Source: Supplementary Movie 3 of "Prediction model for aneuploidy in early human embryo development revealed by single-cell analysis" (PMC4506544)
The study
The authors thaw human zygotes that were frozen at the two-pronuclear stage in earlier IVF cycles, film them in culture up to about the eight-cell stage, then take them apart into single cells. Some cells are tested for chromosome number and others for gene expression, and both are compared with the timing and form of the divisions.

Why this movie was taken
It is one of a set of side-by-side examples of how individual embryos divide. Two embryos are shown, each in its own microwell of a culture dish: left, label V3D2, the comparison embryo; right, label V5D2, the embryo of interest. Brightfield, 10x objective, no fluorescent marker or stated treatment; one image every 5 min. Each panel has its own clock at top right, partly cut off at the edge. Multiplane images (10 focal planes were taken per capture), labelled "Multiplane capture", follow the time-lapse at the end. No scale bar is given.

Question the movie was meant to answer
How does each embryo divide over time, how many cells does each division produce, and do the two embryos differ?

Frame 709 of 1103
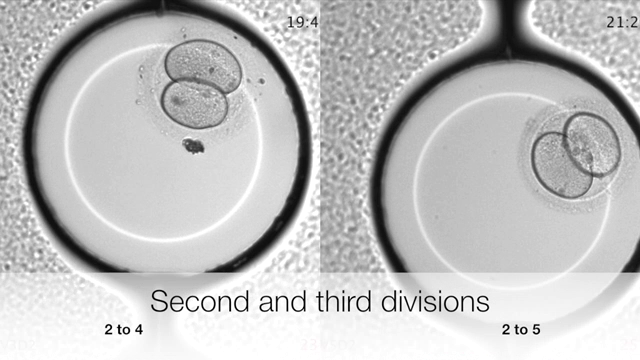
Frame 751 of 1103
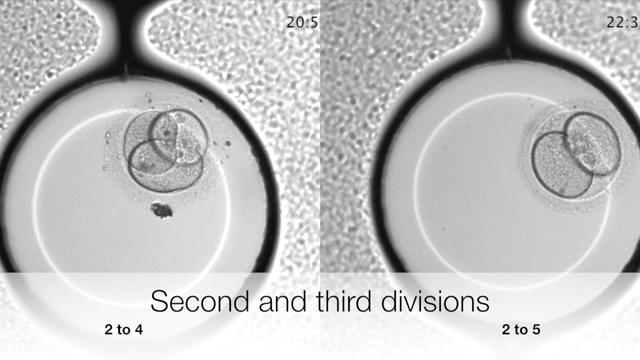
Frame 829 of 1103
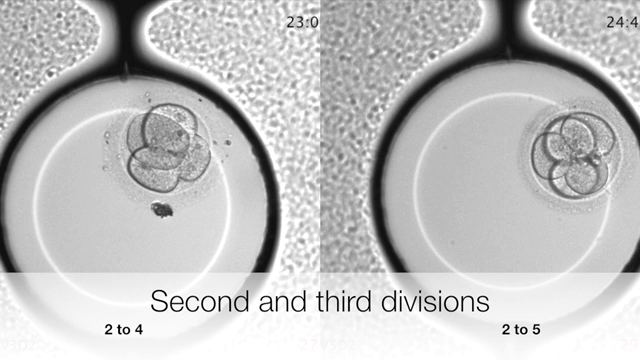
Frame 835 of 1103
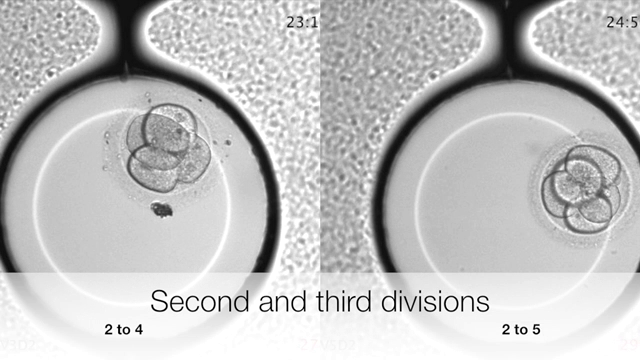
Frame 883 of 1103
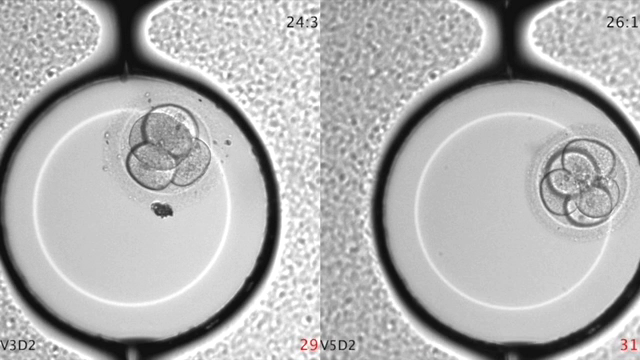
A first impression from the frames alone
One two-cell blastomere yields three sizeable cells within about ten minutes while its sister divides in two. Seen: the body-bearing daughter has already become two cells. The granular daughter is then notched on both sides in one image and replaced by three cells in the next, while the other two outlines stay unchanged. No cell cycle fits in that gap. Known: furrows form between spindle poles, so three products suggest a tripolar spindle. Inference: the fault was confined to one blastomere and arose after an even, bipolar first cleavage. That would make the embryo a mosaic of one three-cell clone and one two-cell clone. The caption announces 2 to 5 but does not say which cell was responsible.

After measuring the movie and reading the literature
One of two early embryo cells splits three ways
In one human embryo the first division is an ordinary two-way split, but one of its two cells then becomes three within about ten minutes while the other becomes two; the movie was published to show exactly this.

What cannot be tested comes first: this is unlabelled brightfield film, so spindle, DNA, chromosome number and mosaicism are not seen, and no karyotype in the paper is tied to this embryo.

What is seen is one event in one embryo. V5D2 first divides evenly with a single furrow. About half a day later the cell holding the dark bodies divides into two, between 22:4x and 23:0x. Some 45 minutes later the granular sister is a smooth single outline at frame 787, notched on both sides at 789, and three outlines at 791. With one image per about three movie frames this takes 5-10 minutes, too short for a cell cycle. The other lineage's two outlines do not change. Five cells remain for about two and a half hours and through the focal sweep. In the comparison embryo both two-cell blastomeres split in two under the same inspection, so 1 of 4 such divisions in this movie is three-way.

Some measurements do not help. Fitted volumes are 75, 72 and 53 against 132 and 117, the right order, but parent and daughter volumes do not balance, so lineage rests on continuous outlines. The third cell is the smallest, and nuclei could not be counted; a large fragment is not excluded.

The first reader's observation is confirmed; the interpretation is partly supported. A tripolar spindle is likely from published cases, not from this film. That the fault arose after the first mitosis is unproven: an even furrow says nothing about nuclei, and averaged frames show two or three ring-like bodies in the granular cell, possibly nuclei.

The finding is not new. This movie's legend calls it an 'abnormal third division (1to3)', and the text counts three such later divisions among twenty. That wording names the later-dividing blastomere, the point the first reader thought missing. Figures 1, 2, 5, 6 and 7 and Supplementary Figures 1-3 add nothing on this embryo. The other two movies show the same class of event one division earlier, in zygotes.

Outside the source, direct cleavage at the two-cell stage giving five or six cells is DUC-2, 9.1% of 21,261 embryos, and commoner in multinucleated blastomeres, 11.9% against 4.9%. Karyomapping has shown matching sets of three clones after both two-cell blastomeres of an embryo divided in three. The event is real, ordinary for its class and already reported; the possible multinucleation would be one more instance of a published association.

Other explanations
(1) One of the three came from A: about 2%. Against: A1 and A2 outlines unchanged 785-801, A had split ~45 min earlier. (2) B already divided out of focus: about 3%. Against: smooth contour to 787, notches at 789 in its whole outline; time-lapse is single plane, so not excluded. (3) Two successive bipolar cell cycles: under 2%, no time for one. (4) Third product is a large fragment without a nucleus: about 10%. Against: B3 is 53-56 against 72-97 for its siblings and persists; for: it is the smallest and its nucleus could not be verified. This would weaken 'three cells' to 'three pieces'. (5) Multinucleated B with more than one spindle, or a furrow error alone: about 20%; brightfield cannot tell. (6) Splice or frame blending: under 1%.

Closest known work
PMC4506544 (source, opened): same embryo and event, reported. PMC5132229 (opened), nearest outside: 21,261 embryos; DUC-2, a two-cell blastomere cleaving abruptly to give 5 or 6 cells, in 9.1%; per blastomere 11.9% if multinucleated against 4.9% if not. Same class; differs in being a population study that requires visible nuclei. PMC5575028 (opened): both two-cell blastomeres of one embryo divide into three, with matching three-clone chromosome profiles; states that later tripolar mitoses affect only part of an embryo. Differs in having karyotypes and both cells affected. PMC10544495 (opened): abnormal second division in 9.7% of embryos; abnormal division associated with mitotic aneuploidy. PMC10488943 and PMC11199590 seen as abstracts only. Left as new: nothing beyond one more example.

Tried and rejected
Duplicated, blended or spliced frames around 787-791: none that could create the event. A as source of the third cell, and a sixth cell in the focal sweep: the dark disc at lower right is the overlap of B2 and B3. First ellipse set misaligned; redone. Volume conservation: failed as a test, too imprecise. Nuclei of the daughters in averaged focal planes: not countable. Ring-like bodies in V3D2 averaged the same way: no comparable clear rings in its in-view lower cell, but overlap and focus differ, so this does not settle multinucleation. Searches for binucleation with tripolar cleavage found nothing closer.

